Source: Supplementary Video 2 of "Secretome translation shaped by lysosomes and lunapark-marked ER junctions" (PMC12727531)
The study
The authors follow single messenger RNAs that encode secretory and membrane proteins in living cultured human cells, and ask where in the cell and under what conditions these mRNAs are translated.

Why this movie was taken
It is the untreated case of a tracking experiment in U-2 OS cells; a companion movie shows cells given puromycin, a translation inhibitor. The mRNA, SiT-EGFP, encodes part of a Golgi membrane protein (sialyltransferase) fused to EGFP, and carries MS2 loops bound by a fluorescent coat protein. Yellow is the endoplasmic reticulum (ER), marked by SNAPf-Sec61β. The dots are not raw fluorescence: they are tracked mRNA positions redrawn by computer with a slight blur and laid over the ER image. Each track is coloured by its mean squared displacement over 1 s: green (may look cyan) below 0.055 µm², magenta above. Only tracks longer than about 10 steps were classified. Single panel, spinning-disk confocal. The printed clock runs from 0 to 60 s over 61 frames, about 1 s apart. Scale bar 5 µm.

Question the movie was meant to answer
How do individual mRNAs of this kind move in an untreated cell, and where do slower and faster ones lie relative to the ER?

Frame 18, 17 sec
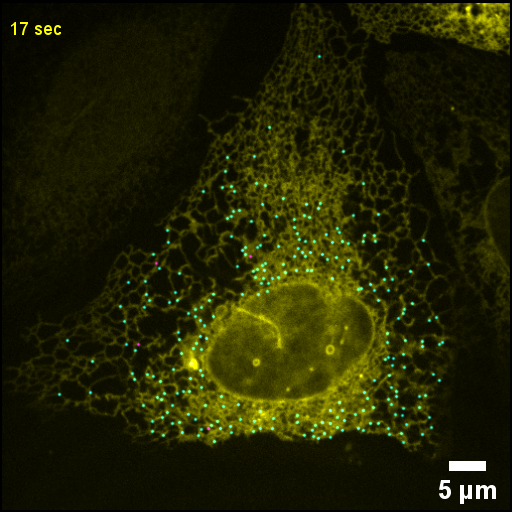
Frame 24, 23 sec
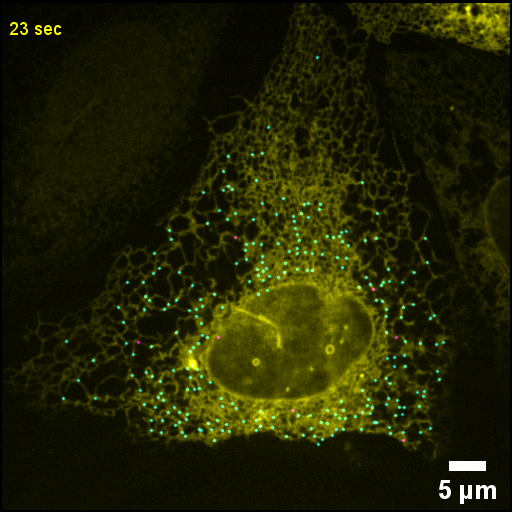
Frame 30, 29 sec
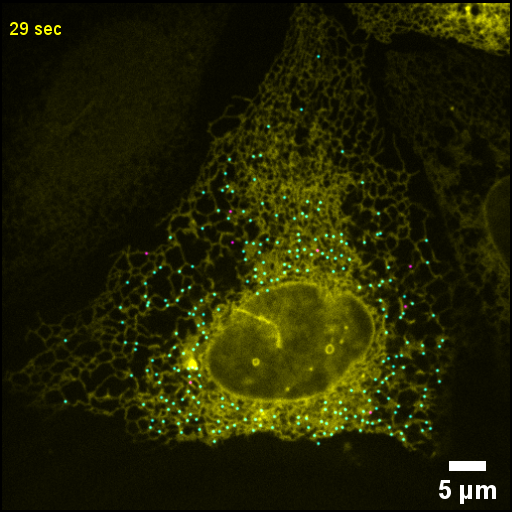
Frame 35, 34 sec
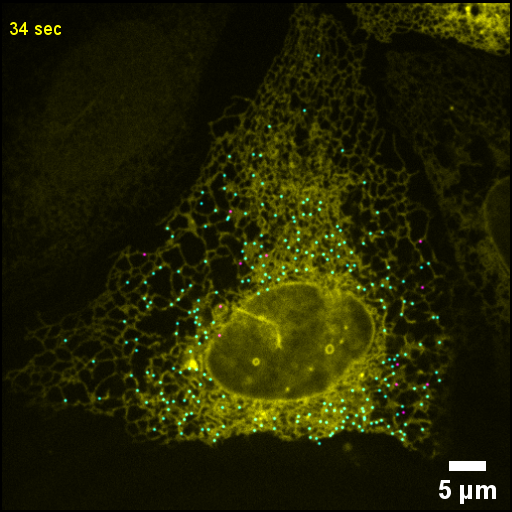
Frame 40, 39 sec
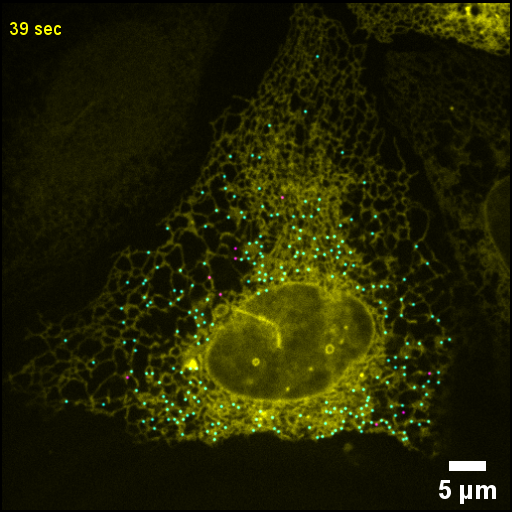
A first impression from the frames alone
Two separate fast mRNA tracks occupy almost the same spot on the nuclear envelope. Seen: a fast mRNA sits on the nuclear outline at about 23-25 s and disappears. At about 34-37 s another fast track sits within roughly half a micrometre of that place, and it too barely travels. Earlier notes treated these as unrelated. Few mRNAs of either class lie on this rim, so a repeat visit is unlikely to be trivial. Known: mRNAs dwell and scan at nuclear pores before export, and the outer nuclear membrane also carries ribosomes. Inference: this may be a favoured export or docking site, or one molecule held at the envelope that jitters above the mobility threshold and was lost by tracking for about 9 s. Large 1 s steps without net travel would suggest a soft tether rather than sliding along the membrane.

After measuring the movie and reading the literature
Fast mRNA pair at nucleus: likely tracking break
In one cell, two short, barely "fast" mRNA tracks are drawn about 0.6 µm apart on the edge of the nucleus eight seconds apart, and nothing measured favours a special docking or export site over one mRNA lost and re-found by tracking, or over chance.

What is untested comes first. The raw coat-protein signal for this cell is not in the movies, so whether the two tracks are one mRNA cannot be settled here, and none of four other movies opened shows a usable nuclear rim.

What is seen is as the first reader described: one pair, in one cell. A fast mRNA is drawn on the left nuclear rim at clock 23-25 s and another at 33-38 s, 0.58 µm apart, with seven empty frames between and almost no drift. The authors' Fig. 1d shows the second dot without comment.

The reading built on it is not supported. Its premise was that mRNAs rarely lie on the rim. But the authors mask the nucleus and say that this also removes signal near its edge. Of 1314 tracks that I linked, none averages more than 0.3 µm inside the rim. Rarity there is at least partly made by the analysis.

The simplest account is one molecule lost and found. Tracks do restart in place: 509 of 1156 slow tracks, against 285 after time shuffling, and a slow mRNA on the upper rim is drawn in frames 1-18 and again in 20-61. The shift of 0.60 µm in eight seconds fits one molecule. Yet testing by gap length cut this down. At 7-9 frames, the slow excess is only 119 against 89, and for fast tracks it is 4 of 145 against 1.9, p=0.12. I put one molecule at about 45% and two chance passers-by at about 35%. A favoured site is not excluded, but has only position in its favour.

The label 'fast' is fragile too. The tracks rest on two and five steps, with MSDs of 0.091 and 0.073 µm² against a cut-off of 0.055. The authors' simulation gives 20% and 6% error at those lengths. Across the cell, 14 of 145 fast tracks are followed in the next frame by a slow one nearby, against 4.2 expected, which suggests that some molecules change colour between fragments, though crossing neighbours are not excluded.

Methods require more than about ten steps, yet 850 of 1314 linked tracks in this movie have fewer than ten positions, 92% of magenta ones. My linking is approximate, but track A, three isolated frames, is visible directly. In this movie, at least some tracks shorter than the stated limit appear to be coloured.

Small net travel shows no tether, since Brownian motion often gives as little. Export, reported to last about 12 ms to several seconds in the nearest paper opened (PMC4159864), cannot be resolved at one frame per second. Nothing new is established.

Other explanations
R1. Two unrelated mRNAs in one place by chance, about 35%. For: ten such magenta pairs occur across the cell; no significant excess of magenta restarts at 7-9 frames. Against: about 6% local expectation.

R2. Slow mRNA coloured fast; can hold together with either of the above, about 35% for at least one track. For: the authors' own simulation gives 20% error at 2 steps and 6% at 5 (Supplementary Fig. 1); my estimate is 10-12% and 3-5%. In 14 of 145 cases a magenta track is followed in the very next frame by a slow one within 0.61 µm, against 4.2 shuffled. Against: both tracks would have to be wrong, which needs one noisy molecule.

R3. Preferred export or docking site visited by different mRNAs, about 4%. For: position on the rim only. Against: one pair, no pore marker; reported export lasts about 12 ms to several seconds, which a 1 Hz movie cannot resolve.

R4. Soft tether of a non-translating mRNA at the envelope, about 8%. For: little net travel. Against: within the Brownian range.

R5. mRNA on ER above or below a slanting envelope; can hold with any of these, about 35%. For: rim broad and blurred here. Against: no z data.

The remainder is unassigned.

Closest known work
Nearest: PMC4159864 (opened, passages), a review of single-mRNA export. Same: MS2-tagged mRNAs tracked at the nuclear envelope, and not all pores equally active. Different: pore labels and 2-20 ms imaging. What is left as new here: nothing established; one unexplained pair.

PMC12727531 (source, opened): same cell, same dot in Fig. 1d, masking and short-track limits stated; no revisit analysis.

PMC3635865 (opened, passages): mRNAs for secretory proteins interact with RanBP2 on the cytoplasmic pore face after export. Same: a reason for such an mRNA to pause there. Different: no live tracking of revisits in the passages read.

PMC9537521 (opened, passages): direction of RNA export through pores; several adjacent pores can export the same mRNA. Different: about RNA ends, not repeat visits.

PMC9217131 (opened by search words): single XBP1 mRNAs on the ER; no nuclear-envelope passage found.

PMC4764586 (abstract only): mRNA motion used to infer translation.

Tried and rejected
Raw MS2 under the dots: absent, the picture outside dots and lettering is pure yellow; Video 1 shows another field. Drift: at most 0.4 px. First colour rule mislabelled frame 26 of track A; replaced by red versus green comparison (a check failed). First mask outline leaked to the border and was dropped; rim traced by dynamic programming. Fast-track enrichment at the rim: 2 of 6 tracks within 0.3 µm, both being this pair, then 0 of 9 and 0 of 12 further out; none beyond this pair. Restart test split by gap: the slow-track excess fades from 259 vs 67 at gaps 2-3 to 119 vs 89 at 7-9 (0.61 µm), and no magenta bin is significant; this lowered my one-molecule estimate from 60% to 45%. Earlier claim that nothing else is drawn within 1.2 µm narrowed to the site midpoint. Tracks were relinked by me, separately by colour, so fragment and length counts are approximate.

